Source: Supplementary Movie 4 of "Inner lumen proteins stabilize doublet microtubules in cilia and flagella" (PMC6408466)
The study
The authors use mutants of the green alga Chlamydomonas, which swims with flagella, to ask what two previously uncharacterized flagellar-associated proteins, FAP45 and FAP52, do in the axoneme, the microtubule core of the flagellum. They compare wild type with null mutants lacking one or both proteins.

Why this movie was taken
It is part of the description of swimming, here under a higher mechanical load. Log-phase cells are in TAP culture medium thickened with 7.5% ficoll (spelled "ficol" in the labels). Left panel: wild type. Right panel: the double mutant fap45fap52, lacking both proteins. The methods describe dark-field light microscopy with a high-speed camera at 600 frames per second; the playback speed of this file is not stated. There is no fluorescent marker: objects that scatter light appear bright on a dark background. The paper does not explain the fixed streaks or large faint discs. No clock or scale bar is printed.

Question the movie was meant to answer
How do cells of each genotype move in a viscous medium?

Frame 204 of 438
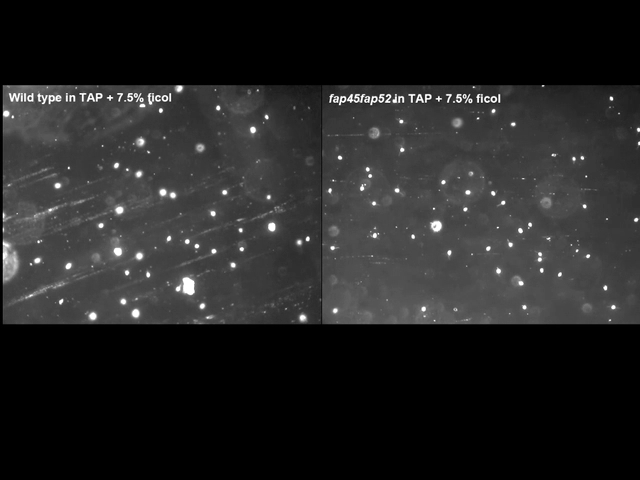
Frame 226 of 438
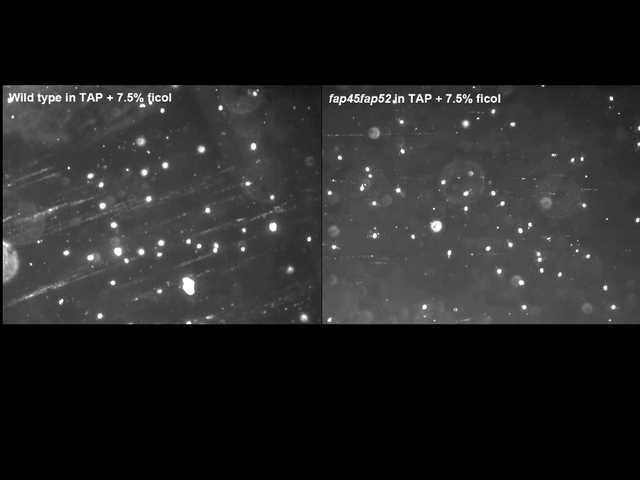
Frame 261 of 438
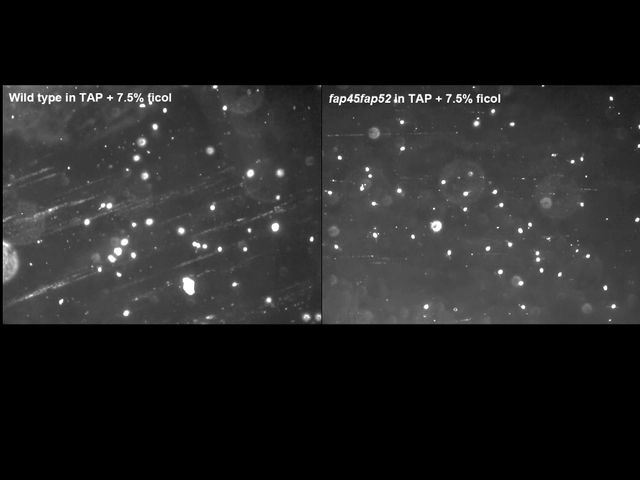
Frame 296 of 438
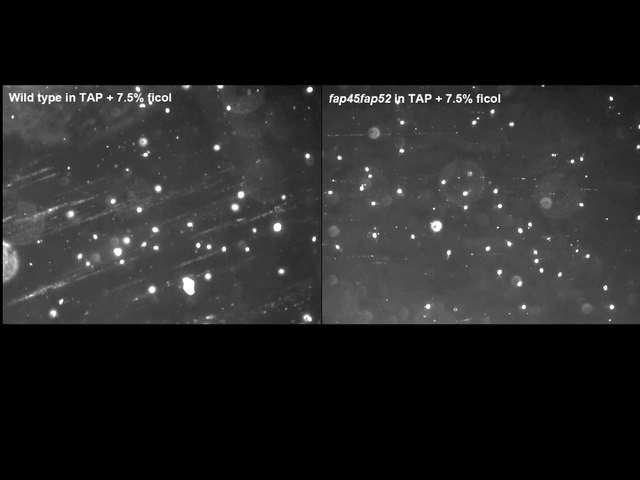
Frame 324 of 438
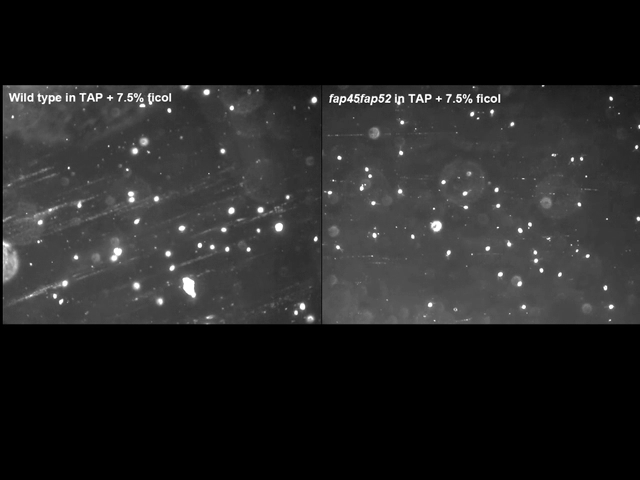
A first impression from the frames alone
A swimmer shoves a non-swimming wild-type cell about one body width and leaves it permanently displaced. Seen in stills: this cell drifts evenly along one axis and holds its transverse position through frame 238. A small swimmer catches up with it, overlaps it at about frame 250, seems to slow beside it, and leaves downward by frame 275. Over that interval the drifting cell jumps ahead by roughly a body width more than its earlier pace predicts. It also shifts sideways by most of a width, then resumes slow drift on the new line to the end. The next cell in the row is advanced slightly. At frames 150-175 two swimmers passed the same row closely without any such step. Known from other work: swimming microalgae can entrain small particles by near-contact flow. Inference: this is near-contact pushing or entrainment of one cell by another in thickened medium. It also shows that this drifting cell is not attached to the glass. The notes describe encounters only by what happens to the swimmer.

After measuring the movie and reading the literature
A swimming alga shoves a resting neighbour aside
In one movie of wild-type algae in thickened medium, a swimmer meets a non-swimming cell and leaves it about one body width away; in 3 of 7 very close approaches the resting cell was clearly moved along with the swimmer, and in the other 4 it was hardly moved.

What could not be tested comes first: no other movie gave a clean repeat (0 of 4), the mutant panel gave one close pass in noisy tracks, and the images cannot show whether two bodies really touch.

What is seen: some wild-type cells do not swim and drift slowly to the right. The last of a row was followed through all 438 frames. At frames 245-248 a swimmer reaches it from the left; the images merge for about ten frames and the pair moves right; they part at frames 260-265 and the swimmer turns down. The resting cell ends 5.4 px ahead of and 3.9 px beside its earlier course, slightly more than one image width, then drifts on at nearly its old pace to the end. The next cell is advanced by 2 px.

An exchange of roles is unlikely. The resting cell keeps its brightness, and a flagellum projects from the lobe that leaves. One measure goes the other way: the resting cell becomes slightly longer, axis ratio 1.07 to 1.17, near the swimmer's 1.14. The third cell of the row changed in a similar way after its own push, so a turn of the body is a fair reading.

How general is it? Nine drifters met swimmers within 5 px seven times. Three of seven ended more than 1 px away, each along the swimmer's path: this event, a 2.7 px push of the third cell at frame 224, and a 1.6 px push of the same resting cell around frame 50. That earlier push corrects the first reader's steady line. In the other four the step was 1 px or less and directed backwards. Without a swimmer within 15 px, 0 of 111 windows gave a step above 1 px, and time-shifted controls gave p=0.0002, also without this event. So displacement follows near passage, but near passage often does not displace. A second swimmer passed 9.7 px away at frame 251, moving the opposite way; a small contribution is possible.

The best reading is a mechanical shove, by contact or by near-contact flow. Which of the two, and whether ficoll matters, is untested.

The paper uses the movie to contrast swimming and stopping; the passages read, Fig. 1, Supplementary Fig. 3 and the review passages do not mention encounters. Chlamydomonas is known to carry micron beads in rare close encounters, and transport of cell-sized particles is treated as known. What remains new is only that the passive body is another alga: modest and expected.

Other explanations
1. Exchange of identities: about 6%. For: images merge for about 10 frames, and the axis ratio rises to a swimmer-like 1.17. Against: flux continuity, the flagellum on the leaving lobe, the same slow drift before and after. The axis-ratio change is not decisive: the third cell, pushed at frame 224 with its images still separable, changed likewise, 1.09 to 1.15, and the cell here kept rising to 1.27 long after the event, which suggests a turn of the body. 
2. Own flagellar twitch of the resting cell when touched: about 3%. Its flagella are not resolved, so this is untested; 0 of 111 quiet windows show such a step. 
3. Artefact of merged or saturated blobs: about 1%. The new line lasts 160-plus frames. 
4. Stage or bulk-flow shift: below 1%. Cell 116 shows no step above 0.6 px. 
5. Far-field flow, or the second swimmer at 9.7 px: unlikely for this step, because passes at 8-13 px mostly give under 1 px and the second swimmer moved the opposite way; it may add to it.

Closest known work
Nearest: PMC4992151 (opened), Jeanneret et al. 2016. Swimming Chlamydomonas entrain 1 µm beads in rare, near head-on encounters; jumps average 12.6 µm and last about 1.5 s, with weaker loop-like effects at larger distance. Same: organism, rarity, near contact, lasting jumps, decline with distance. Differs: beads, a 26 µm Hele-Shaw cell, no ficoll. What is left as new: the passive body is another alga of about equal size. 
PMC13014229 (opened in passages): states that transport of particles of similar size to the microorganism by single swimmers, including steric alga-bead interaction, is already reported; its own result is convective transport of much larger beads. 
PMC9378696 and PMC10723115 (abstracts only, not opened): algae with colloids under confinement; theory of tracers scattered by swimmers.

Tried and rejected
Identity swap: flux and flagellum speak against it, axis ratio for it or for body rotation. The swimmer's flux after the event is variable (sd 1063) and may include neighbours. Duplicated frames: none in the wild-type panel. Track 109, which wiggles by itself far from swimmers, inflated the first distance table and was left out. Some entries in the per-encounter table count one event more than once, so distinct approaches were recounted as 7. Mutant panel: 1 close pass only, with residual steps up to 3.5 px far from any swimmer, so tracking there fails its control. Movies 1, 3 and 9: tracking unreliable or no encounters. Depth change after the push: drift 0.063 to 0.059 px/frame, no evidence.

